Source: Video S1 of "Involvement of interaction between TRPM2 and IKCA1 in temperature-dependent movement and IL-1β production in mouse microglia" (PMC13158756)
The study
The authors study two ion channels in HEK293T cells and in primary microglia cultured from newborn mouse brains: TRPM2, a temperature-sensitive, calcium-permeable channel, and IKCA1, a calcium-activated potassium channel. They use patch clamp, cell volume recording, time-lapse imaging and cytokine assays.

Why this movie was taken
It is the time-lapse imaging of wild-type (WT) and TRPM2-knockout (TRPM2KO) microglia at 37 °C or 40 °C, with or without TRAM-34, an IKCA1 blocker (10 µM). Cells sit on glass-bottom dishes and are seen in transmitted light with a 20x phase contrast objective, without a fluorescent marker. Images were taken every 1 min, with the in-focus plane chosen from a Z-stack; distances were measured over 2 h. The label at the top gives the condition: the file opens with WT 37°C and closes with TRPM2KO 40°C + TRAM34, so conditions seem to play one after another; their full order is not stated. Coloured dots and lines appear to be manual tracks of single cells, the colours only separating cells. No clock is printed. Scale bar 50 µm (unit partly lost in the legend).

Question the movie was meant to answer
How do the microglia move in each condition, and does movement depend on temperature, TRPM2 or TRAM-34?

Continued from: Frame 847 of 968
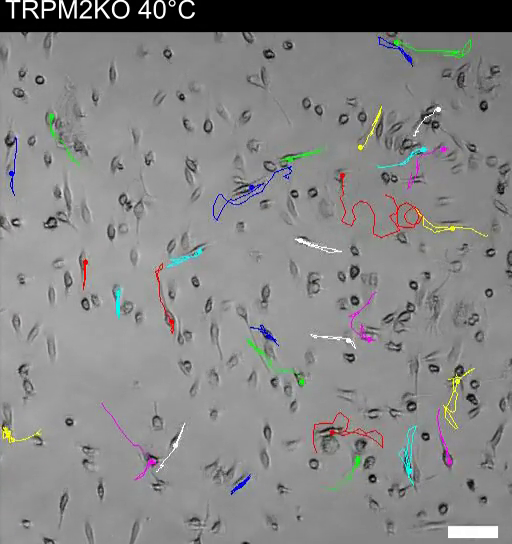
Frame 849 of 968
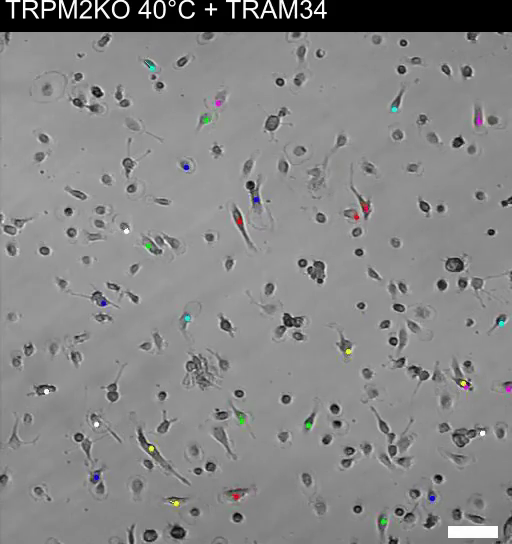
These are new TRPM2-knockout microglia at 40 °C with IKCA1 blocked, so the abrupt change is another change of culture, not the previous cells slowing. With both channels out of action, remaining movement must rely on other calcium and potassium routes and on heat's direct effects on actin and myosin. The key comparison is with the warmed knockout cells without TRAM-34: shorter travel here would suggest that IKCA1 supports warm crawling using calcium from a source other than TRPM2.

The cells can still spread. Some surround a compact body with a thin skirt, as in the drug-treated knockout culture at 37 °C, and a few, such as the tracked cell left of centre, hold a one-sided lamella. A skirt probably reflects actin pushing outward all round without one dominant front. Other cells are long spindles or carry several thin processes, while many remain small and round. Tracked cells show almost no displacement yet, but one or two minutes reveal little about motility.

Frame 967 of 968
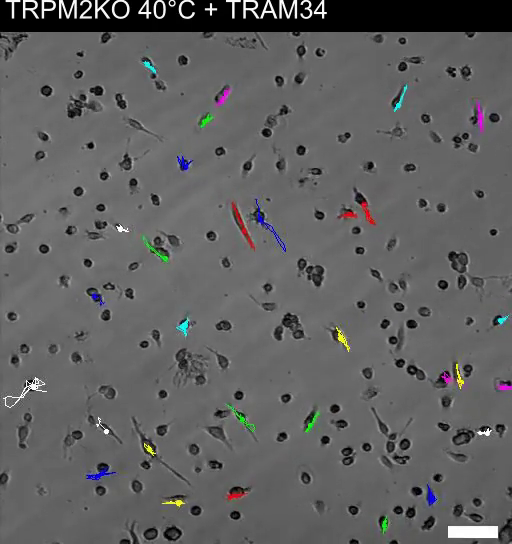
With both channels out of action and heat on, these TRPM2-knockout microglia can still crawl fast, but few turn it into lasting travel. The central lamella-bearing cell runs nearly 60 µm in the first 20 min, about 3 µm/min, loses its lamella, returns most of the way even faster, within about 12 min, then stays put, compact and ragged. A left-edge cell also makes an early out-and-back run. The neighbouring spindle shows front–rear switching: it creeps nearly 20 µm toward a lamella at its upper end, holds there for about 45 min, then spreads a new lamella at the tip of the opposite process, slides about 45 µm into it, and moves partway back. Actomyosin therefore still couples a front to the body.

Most other tracked cells stay within about 12–22 µm, well short of the warmed knockouts without TRAM-34, consistent with IKCA1 supporting travel using non-TRPM2 calcium. They still exceed the drug-treated knockouts at 37 °C, so heat helps even here.

Many skirted cells retract and become round, including the large flat one at upper left. Weaker adhesion or heat stress could explain this and could itself shorten runs, so the shorter travel cannot be credited to IKCA1 block alone.

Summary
Microglia crawl by extending an actin-rich lamella, gripping, and pulling body and rear forward with myosin. Warmth-sensitised TRPM2 could admit calcium that opens IKCA1; potassium exit would then sustain calcium entry and perhaps shrink the cell locally. The movie shows shape and movement, not these fluxes.

Eight cultures follow one another, each for about 2 h with some 30 tracked cells. Untreated wild-type paths average about 170 µm at 37 °C and 260 µm at 40 °C, where many cells carry broad lamellae from the start and begin near 3 µm/min. Knockout paths average about 115 and 155 µm. TRAM-34 goes with shorter paths in all four pairings (about 95, 150, 70 and 120 µm in the same order) and even more with shorter reach: half the drug-treated knockouts stay within 10 µm of their start at 37 °C and 18 µm at 40 °C, against 33 and 47 µm without it. Pace falls over the two hours in most cultures. Crawling survives loss of either channel's activity, but sustained travel is more fragile.

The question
Movement differs with all three factors. Heat accompanies longer paths in every pairing. Warmed wild-type cells (243–363) slow gradually but stay faster than 37 °C cells at the same stage. Knockouts move less than wild type at both temperatures and lack the early burst, yet still gain about a third with heat (485–605, 727–847). TRPM2 may therefore raise motility and the early response without being the only heat sensor; earlier work found the same pattern and pointed to TRPV4 (PMC8092382). TRAM-34 shortens travel most clearly in knockouts, whose fields are similarly crowded, so IKCA1 may also work with calcium from other sources. In rat microglia, however, the drug slowed migration only after IL-4 stimulation (PMC4077126). Wild-type fields differ two- to threefold in cell number, each condition is one field of selected cells, and small tracking jitter lengthens paths, so replicate cultures must decide.

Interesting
First, many microglia travel back along their own paths, and some rebuild a lamella at the opposite end (273–319, 861–939). Front and rear probably swap, so path length exceeds ground covered. I am confident of the reversals, less so of the mechanism. Imaging actin and calcium together, and scoring persistence separately from speed, would test it.

Second, protrusion can uncouple from travel: under TRAM-34 a central knockout cell switched its lamella between sides, then held it for about 20 min without advancing (679–725). IKCA1 may help convert protrusion into traction or free the rear, where the channel gathers in migrating T cells (PMC3428288). A wild-type cell at 40 °C also switched lamellae without advancing, so confidence is low. Traction-force imaging with IKCA1 knockout and drug washout would help.

Third, many skirted knockout cells rounded up at 40 °C with TRAM-34 (849–967). Weak adhesion or heat stress could cause this and shorten runs. The rounding is clear, its cause is not. Viability dyes, adhesion staining, a vehicle control and return to 37 °C would separate these.

